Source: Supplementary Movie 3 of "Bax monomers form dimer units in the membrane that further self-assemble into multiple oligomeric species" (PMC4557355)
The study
The authors use a cell-free system to ask how many molecules of the pro-apoptotic protein Bax are present in individual Bax particles in a membrane, and how regulators of Bax affect this. Purified full-length human Bax carries one green dye (Alexa488 or Atto488) on a single cysteine; about 70-80% of molecules are labelled. The membranes are supported lipid bilayers on glass made of phosphatidylcholine and cardiolipin (8:2), a simple model of the mitochondrial outer membrane.

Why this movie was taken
It illustrates the raw time-lapse recordings used for single-particle fluorescence measurements. Single panel, greyscale, TIRF microscopy with 488 nm laser excitation; bright spots are labelled Bax particles. Scale bar 5 µm. Methods give 1 ms illumination and 90 ms delay between frames for 500 frames; this file has 150 frames, so its exact timing is uncertain. The caption does not say whether Bax was added to a ready bilayer or to vesicles first, or which activator was used.

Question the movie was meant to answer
How does the fluorescence of individual Bax particles behave over time under repeated laser excitation?

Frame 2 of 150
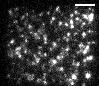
Bax is a pro-apoptotic protein that, in healthy cells, stays largely in the cytosol as a folded monomer with its C-terminal helix tucked into a groove. In cells, activators such as tBid release that helix; Bax then inserts into the mitochondrial outer membrane, dimerises, assembles further and opens pores that let cytochrome c out. Here that membrane is reduced to a bilayer of phosphatidylcholine and negatively charged cardiolipin, a lipid that favours tBid binding and Bax activation. Each labelled Bax carries one dye, so a particle's brightness reports roughly how many labelled molecules it holds, and repeated excitation should destroy those dyes one by one, giving countable steps; the unlabelled 20-30% must be corrected for.

At the start, Bax is already at the membrane as dozens of discrete particles, since TIRF excites only dye close to the glass. Their brightness varies widely, from barely above background to saturated, which fits a mixture of assembly sizes, although uneven illumination could contribute because the brighter particles cluster on one side. Each spot is blurred by diffraction, so its width is not the oligomer's size, and the largest, irregular patches are probably several neighbouring particles or aggregates. One frame cannot show whether particles are mobile or still assembling.

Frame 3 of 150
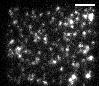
Most of the brighter Bax particles stay anchored where they were, including the large patches and several isolated spots, so these assemblies barely move between two exposures. If the interval is near the stated 90 ms, a protein diffusing freely in a fluid bilayer (about 1 µm²/s) would typically shift by about half a micrometre. The holding particles are therefore probably slowed by their size, by several membrane-inserted helices, or by contact with the glass. In another mitochondria-like bilayer, Bax likewise included a stationary form, at or below about 0.1 µm²/s (PMC8348223).

Brightness is less stable. The field as a whole loses about 15% of its light in this one interval, as expected if the laser is already destroying dyes in many particles at once. One well-defined particle near the centre drops to background, and a neighbour of the bright particle below it dims by about a third. Bleaching would do this without any loss of Bax, but so would a dark state, movement or detachment. A few sites brighten instead, which bleaching cannot explain; with millisecond exposures, photon noise and blinking probably contribute. A drop must persist before it counts as a bleaching step.

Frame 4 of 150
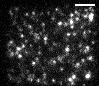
Several Bax particles lose signal without leaving their places, which points to dyes going dark more than to Bax moving away. The isolated bright particle on the right loses roughly a third of its light at the same position, and a particle beside the irregular patch below it falls by about half. A partial loss is what an assembly with several dyes would show after losing some of them, but photon noise in millisecond exposures could look similar, so these are only candidate bleaching steps.

Within the irregular patch, the lower part fades much more than the upper, supporting the idea that it holds several emitters, probably neighbouring particles.

The loss is not one-way. The particle left of that patch brightens, and compact spots strengthen on the left where the signal was weak. Bleaching cannot produce these; dye recovery, noise, diffusing Bax or fresh binding could. The largest assemblies still hold their positions.

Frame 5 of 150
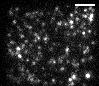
Several Bax particles lose most of their signal in one interval while others hold theirs, as expected if each particle's few dyes go dark independently. On the right, three well-defined particles, one above and to the left of the irregular patch and two below it, fall by about half or more at about the same places. This is probably bleaching or a dark state rather than Bax leaving, though one frame cannot tell.

The isolated right-hand particle that dimmed last time is almost fully bright again, so that dimming was noise or a reversible dark state. The particle beside the patch that halved with it falls further and is now a better bleaching candidate. The patch also argues for reversibility: its lower part regains signal as its upper part fades, so the earlier fade was not lasting bleaching and probably reflected blinking, noise or small movements among several emitters.

Another spot near the right edge also brightens where weaker signal already lay, more like recovery or noise than new Bax binding. The brightest assemblies remain in place.

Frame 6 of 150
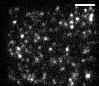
The Bax population is losing light fast: after four intervals the field carries about a third less signal than at the start, as expected if each exposure bleaches a share of the dyes. The haze between particles falls with it, so the unresolved signal probably also comes largely from bleachable dye near the membrane.

In the lower right, the brighter member of a close pair collapses to a dim, diffuse remnant while its partner dims only slightly and the large isolated particle beside them stays bright. Because these neighbours hold, a focus or laser change is unlikely; dyes in that one assembly have probably bleached or gone dark, although partial movement away is possible. Two compact particles below the upper-right cluster also dim roughly in place.

Other Bax sites brighten against this decline. Near the centre, a compact particle emerges over faint signal, to the left of an elongated particle that persists; signal also rises at the lower edge, left of centre. Dye recovery or noise in an existing assembly could do this, as could a diffusing Bax particle arriving. No single bleaching step can be confirmed yet.

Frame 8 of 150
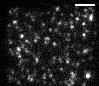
Individual Bax particles keep losing signal abruptly and independently. The elongated particle right of centre stays bright through most of the interval, then disappears within one exposure with almost no remnant. A new particle about 3 µm below it was already brightening while the elongated one was still bright, so simple movement from one site to the other does not explain the loss. Its few dyes probably bleached or went dark together, although detachment would look the same.

In the upper-right cluster, two Bax particles fade over successive exposures while two close neighbours hold, which again argues against a change in focus or laser power.

The compact particle that emerged near the centre has already faded, so its signal was transient: blinking, noise or a passing Bax molecule. Two particles below the brightest upper-right assembly strengthen over existing weak signal, favouring dye recovery or local gain of Bax over bleaching. The large lower-right assembly looks unchanged, probably because it holds many dyes, but its core is at the display's limit, so early dye losses there could be hidden.

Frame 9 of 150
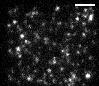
Two kinds of Bax signal now separate: stable assemblies that keep their places and brightness, and short-lived signals that come and go. The large lower-right and upper-right assemblies and several left-side particles persist, so they probably carry many dyes or are well anchored.

Right of centre, the particle that stood out last time below the vanished elongated one is itself lost, while two compact signals appear nearby, the closer about 1.8 µm away. At 90 ms and about 1 µm²/s, a single Bax would rarely travel that far, so these are more likely separate molecules arriving or dyes recovering, although a longer true interval would allow movement. The bright particle near the right edge also disappears as weaker signal strengthens to its left.

A particle just right of centre falls to a faint remnant in place, a new candidate bleaching step. One of the two particles I read as recovering or gaining Bax has dimmed again, so that rise was probably fluctuation.

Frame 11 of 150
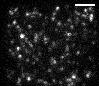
The Bax population has now lost half of its initial light, and its largest assemblies join the decline in place, as expected when particles with many dyes bleach a few at a time. The large lower-right assembly fades over two successive exposures without moving. In the upper-right cluster, a bright Bax particle on the left side dims first to an intermediate level, then to near background. That staircase is the pattern dye counting relies on, but three exposures cannot show that its levels are stable. The left-side assembly of similar brightness holds, arguing against a general drop in focus or laser power.

The brightest upper-right assembly now shows two maxima, so it probably contains at least two neighbouring emitters.

The two compact signals right of centre vanish within one exposure and only weak signal follows, supporting transient molecules or blinking. Other sites gain signal along the upper edge, so recovery, noise or Bax arrival still accompanies bleaching.

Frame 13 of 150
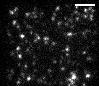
Bax assemblies regain signal as well as lose it, so a fall over two exposures is not enough to count a bleached dye. The isolated lower-right assembly, whose fade I read as the start of bleaching, is bright again in place over both new exposures; that fade was therefore mostly reversible, probably blinking or noise. The upper-right particle with the apparent staircase also returns to about half its former brightness, so its steps were not simply dyes destroyed in turn. The assembly left of the isolated one strengthens, through dye recovery, noise or added Bax.

The two-peaked upper-right assembly behaves differently: its upper part dims first, then its lower part, leaving a weak remnant at the same site. This supports two neighbouring emitters losing signal independently, and is a better bleaching candidate if it stays dim.

Right of centre, a compact particle sharpens at the place where the elongated particle vanished around frame 8. Weak signal had persisted there, so recovery of a dark dye in an anchored assembly fits best, though local gain of Bax is possible. Several left-side assemblies hold position, one dimming and recovering.

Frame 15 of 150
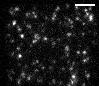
Bax assemblies again switch in both directions, so reversible dark states, noise or exchange of molecules still limit dye counting. The remnant at the right edge of the upper-right cluster, probably the two-peaked assembly I proposed as a bleaching candidate, brightens strongly over both new exposures; that loss was therefore not simply permanent bleaching, although newly arrived Bax could also restore signal.

Better candidates appear elsewhere. On the left, one Bax particle fades progressively in place while its neighbour about 2 µm below stays bright, and right of centre two bright particles drop to dim remnants and remain low for two exposures. The isolated lower-right assembly holds for one exposure, then dims again.

Near the right edge, a Bax particle emerges over barely detectable signal beside one that persists and strengthens, so it is not that neighbour relocating; arrival or dye recovery fits. Stable left-side particles argue against a general loss of focus.

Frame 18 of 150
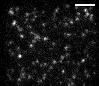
Bax bleaching now looks light-driven across the field: the side that began much brighter has faded faster and is no brighter than the other, as expected if stronger excitation both brightens dyes and destroys them sooner. Total light is below 40% of its starting value.

The lower-right assembly to the left of the isolated one declines steadily over three exposures, without plateaus. That suits a particle with several dyes bleaching too close together to separate, though switching or gradual loss of Bax could look alike. The recovered assembly at the right edge of the upper-right cluster stays bright for two exposures, then halves.

Other losses are abrupt. Of two neighbouring particles right of centre, the left vanishes first, while the right persists for two more exposures before disappearing. Their independent timing fits separate dyes failing, but detachment is possible. The Bax particle just below them persists, dimming and then brightening, so focus loss is unlikely.

The isolated lower-right assembly brightens slightly before dropping, so its previous dimming was not permanent bleaching. Several left-side assemblies stay anchored, one gradually weakening, while new compact signals elsewhere fit recovery or Bax arrival.

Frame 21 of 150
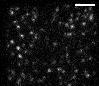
Signal gain at Bax assemblies now lasts several exposures, which bleaching cannot produce. On the left, one particle climbs from weak signal over two exposures until it matches its anchored neighbour about 2 µm below, then stays bright. That neighbour holds its place, so the gain is not its relocation; Bax joining an existing assembly or several dyes recovering would fit, and brightness alone cannot separate them. In the upper right, a compact particle reappears and persists for a second exposure, at a site that was bright around frame 8 and then dark, so a recovered dye is likelier than newly bound Bax. The assembly at the cluster's edge also strengthens again, so its recent fade was reversible.

Losses continue elsewhere. The bright particle left of centre drops almost to background within one exposure and stays low for three, making it a better candidate for bleaching, although detachment or diffusion away is possible. The isolated lower-right assembly falls to a faint remnant by the second exposure but is partly restored in the last, so its loss again was not permanent bleaching.

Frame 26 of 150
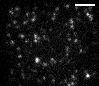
Bax assemblies again gain and lose signal in place, so dye switching or molecular exchange continues alongside possible bleaching. Near the centre, one particle jumps from faint signal to full brightness in a single exposure, holds for a second, then drops to an intermediate and a weak, broken-up signal. The staircase down fits dyes failing in turn, though movement could contribute at the end. About 4 µm to its left, another particle brightens progressively over four exposures at one site.

Both sites carried strong Bax signal in the first frames and then faded, so several dyes recovering in anchored assemblies explains the gains more simply than new Bax landing twice at old places. Addition of Bax to a surviving assembly remains possible.

On the left, the upper particle of the 2 µm pair fades and stays low, so the gain I reported was temporary, not evidence of stable Bax addition. Its neighbour dims and briefly recovers in place. The isolated lower-right assembly climbs back to high brightness and stays there, so its recent dark spell was reversible, and a general loss of focus or excitation is unlikely.

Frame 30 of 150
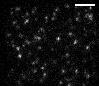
Bax assemblies lose signal without moving, at different rates, as expected if the dyes in each particle fail independently. Left of centre, the bright assembly, probably the one I saw building up over four exposures, collapses within one exposure to a weak, diffuse remnant and stays low for three more. Several dyes bleaching or going dark together fits, as does most of the complex leaving. Its neighbour about 2 µm away brightens at that moment but already carried signal, and fades over the next exposures, so relocation is not required.

The isolated lower-right assembly declines more gradually, bright for one exposure and then progressively weaker, a bleaching candidate weakened by its earlier recoveries.

In the left-side 2 µm pair, the upper particle regains signal while the lower stays anchored and bright; its earlier fade was therefore not simply permanent bleaching. Near the centre, a compact particle appears over background and strengthens for a second exposure, through Bax arrival or dye recovery.

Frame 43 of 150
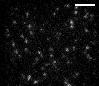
One Bax site in the upper right shows that going dark need not mean bleaching or detachment. A particle that was bright in the first frames and again around frame 23 reappears there, becomes one of the brightest for about four exposures, fades to background over the next two or three, then returns at the same place. A second signal about 1 µm away strengthens over earlier faint signal. Dye switching in an anchored assembly would explain these repeated returns most simply, although one Bax leaving and another landing there is possible.

More lasting losses accompany it. The compact central particle falls, partly recovers, then fades over several exposures, leaving only diffuse signal; its neighbour to the right fades too. These suit bleaching but could be departure. In the left-side pair, long among the steadiest Bax particles, both members dim together in the last exposures, too recently to count.

A right-edge and a lower-edge assembly hold their places despite flicker, making general focus loss unlikely.

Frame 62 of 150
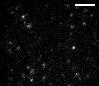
The Bax population has already given up most of its fluorescence, and the decline is now slow: the rapid loss of the first frames has flattened, as bleaching would if most dyes are spent and a few survivors remain. Fewer particles stand above background than at the start of the interval, and most are dim, but a few remain sharp and bright, so defocus alone is unlikely.

The flickering upper-right site gives a better bleaching candidate: its lower particle brightens, stays strong, then drops to a weaker level and remains detectable in place. Some dyes have probably failed while the assembly stays anchored. The lower-edge assembly also weakens in place.

Right of centre, one site shows weak signal, goes undetected and reappears several times, then becomes the brightest particle. Its repeated position favours an anchored assembly with switching dyes, although Bax rebinding is possible. Its neighbour about 1.8 µm to the left fades, returns as an elongated signal, then disappears, so its first loss was not simply bleaching.

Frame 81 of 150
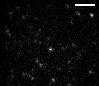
Most Bax signal stays dim, but a few sites gain brightness, so reversible dye switching or arriving labelled Bax still offsets bleaching. At the upper right, one Bax site holds its position to within the blur: it brightens weakly, becomes undetectable, then returns and strengthens until it is the brightest particle there. The upper member of the flickering pair nearby also relights at its old place, stays bright for several exposures and fades. Repeated return favours anchored assemblies with switching dyes, although Bax rebinding would look alike. The central particle builds from faint to bright with at most about half a micrometre of drift, which fits gradual Bax addition, dye recovery or another particle moving in.

More lasting loss occurs at the upper left, where two neighbouring particles dim separately but both go dark in the same exposure, the lower without clear recovery: bleaching candidates, or departure. Right of centre, the previously brightest particle drops abruptly and later shows only weak signal at its site.

The weak lower-edge spot stays in place with little further fading. Bax with a few dyes should bleach away, so this steady light may partly be another emitter.

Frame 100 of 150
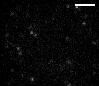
One Bax particle now shows the loss dye counting looks for. About 1 µm from the lower-edge spot, a particle brightens over several exposures, stays high apart from one dip, drops to about half, holds that level for about five exposures, then goes dark while its weak neighbour remains. Two dyes, or two groups of dyes, failing in turn would fit; its rise could be recovery or Bax arrival, and departure could end it.

Elsewhere Bax is mostly reduced to weak signals. The central particle collapses early and then shows only intermittent faint signal, so its earlier gain was not lasting Bax addition. Left of centre, a particle brightens strongly, fades and remains weak at its site, as an anchored assembly with few working dyes would.

At the upper right, two sites about 1 µm apart fluctuate in place, the right one dimming, recovering twice and then going dark, too recently to count as bleaching.

A few weak spots at the upper edge, the lower edge and the lower right scarcely fade at all. Their resistance to bleaching sets them apart from the labelled Bax around them, so they are poor evidence for anchored Bax.

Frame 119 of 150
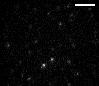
Bax signals now come mainly as brief flares over a few steady spots. The steady ones, at the upper edge, the lower edge and the lower right, keep nearly constant brightness while other particles have bleached, so they may be another emitter or a fixed background spot rather than Bax.

To the left of the upper-edge spot, a Bax particle brightens over successive exposures, then fades almost completely without moving. The same site was bright through the first frames and again in the eighties, so dyes switching back on in an anchored assembly fit better than a new arrival. On the far left, a particle fades as a second appears about 1.2 µm away; both are visible at once, so simple relocation is unlikely.

More Bax particles are detectable midway than at the start, which bleaching alone cannot explain. Near the upper edge, a particle switches on in one exposure to become the brightest, then drops to less than half and holds for the last three. Two near the centre end bright, nearly 3 µm apart: the right over earlier weak signal, the left at a site dark throughout this interval but bright around frame 60. Recovery is likelier for both, though arrival is possible.

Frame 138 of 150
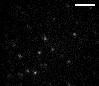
One Bax particle at the upper left behaves as a single dye should: it comes on within one exposure, keeps almost the same brightness for nine, then goes dark within one. Bleaching of the last active dye, a dark state or departure of a single molecule would fit. A lower-left particle also ends abruptly after a long bright spell.

Brighter Bax signals rarely last. The two bright particles I singled out are nearly lost early on, so their gain was brief, whether from dye recovery or arriving Bax. A very bright particle next flares about 2 µm from the steady spot right of centre, drops to a faint remnant that persists in place, then goes undetected. Stepwise dye failure fits, but its sudden appearance suggests arrival or recovery first.

A site left of centre shines, goes dark, then returns to the same place, favouring dye switching in an anchored assembly over rebinding. The upper-right pair brightens at sites that were bright in the first frames, then the lower member fades before the upper. Other Bax particles appear on the left as these dim, so bleaching is not yet the whole story. The weak spots near and right of centre do not fade, so they may not be Bax.

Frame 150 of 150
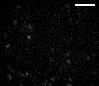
Bax particles end the recording mostly dim, through independent losses that fit progressive bleaching with dye switching and perhaps Bax exchange. The site left of centre that had gone dark and returned weakens, then goes dark early in the interval. A different particle below it stays bright for most of the interval, drops to a faint remnant, then becomes undetectable, as its last dyes failing in turn would do.

In the lower-left pair, the right particle drops to about two-thirds, holds that level for about five exposures, then goes dark. The left one disappears, returns for three exposures and goes dark in the same exposure as its partner. The first pattern suits dyes bleaching one after another; the second shows a dark spell that was not bleaching.

About 1.5 µm from the steady central spot, another Bax signal brightens, persists, then fades. It lies at a site bright in the first frames and dark for most of the recording since, so an anchored assembly recovering a dye is likely.

Signals still emerge on the left at the end, so fluorescence loss is not purely one-way. Counting Bax molecules therefore needs particles with lasting steps, separated from blinking and transient signals.

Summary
In cells, activated Bax inserts into the mitochondrial outer membrane, assembles and opens pores that release cytochrome c. Here, dye-labelled Bax in a phosphatidylcholine–cardiolipin bilayer reports its assembly through particle brightness, because each labelled molecule carries one dye. Pore opening itself is not visible.

At frame 2, Bax was already present as dozens of particles of very unequal brightness, probably assemblies of different sizes, although uneven illumination contributes. The field lost light at once: about a third by frame 6, half by frame 11 and over 60% by frame 18, settling near a low floor by about frame 80. The overall decay constant is about 17 exposures, shorter (about 14) on the initially brighter side and longer (about 21) on the dimmer, as light-driven bleaching under uneven excitation predicts. If the stated 90 ms delay applies, the file spans about 14 s, but its true timing is uncertain. Individual particles dimmed independently and mostly in place while others recovered or reappeared. Many kept their sites, so fading light need not mean lost protein.

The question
The movie answers this largely. Under repeated excitation, Bax fluorescence falls roughly exponentially, while individual particles lose signal at different times, mostly without moving. Some losses are step-like: one particle at the upper left is nearly constant for nine exposures and gone in the next (frames 120–129), and others fall to an intermediate level before going dark (near the lower edge, frames 90–100; lower left, frames 135–146). This fits dyes bleaching one by one. However, signals also recover in place (frames 8–13, 18–26, 43 and 104–119), and large bright assemblies fade without countable plateaus (lower right, frames 15–18). Noise, switching and display clipping mean the movie alone cannot give a Bax stoichiometry, nor exclude detachment.

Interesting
Bax sites relight. About half of the signals in frames 100–150 lie within 0.4 µm of a place that was bright in frames 2–30, against about a tenth expected by chance. Dye switching in anchored assemblies is likeliest, but rebinding at preferred sites is possible; I am fairly sure of the reuse and moderately sure of the cause. Alexa488 can be switched through a dark state in special media (PMC5979344), but the conditions here are unknown. Immobilised, singly labelled Bax under the same laser would measure blinking; two-colour Bax would reveal replacement.

The remaining late signals lie away from early bright sites. They may be labelled Bax arriving or moving, or dim particles missed at first; my confidence is low. In the paper's companion movies Bax was incubated with vesicles before the bilayer formed, which would leave less free Bax, but whether that holds here is not stated. Washing out free Bax, or bleaching a region and watching for recovery, would distinguish these.

A few weak spots (upper edge, lower edge, right of centre) hardly fade while everything else does. They are probably not the same bleachable dye on Bax and should be left out of counting; an unlabelled-Bax bilayer would show whether they are background.

Other particles barely move, with apparent shifts of about 0.1 µm or less between exposures. In a similar bilayer, Bax included stationary particles and a loosely bound form too fast for camera tracking (PMC8348223), so a mobile pool could go unseen here. The cause of anchoring is open: inserted oligomers, bilayer defects or contact with glass. Tracking Bax on a polymer-cushioned bilayer, with an insertion-defective mutant, would test this.

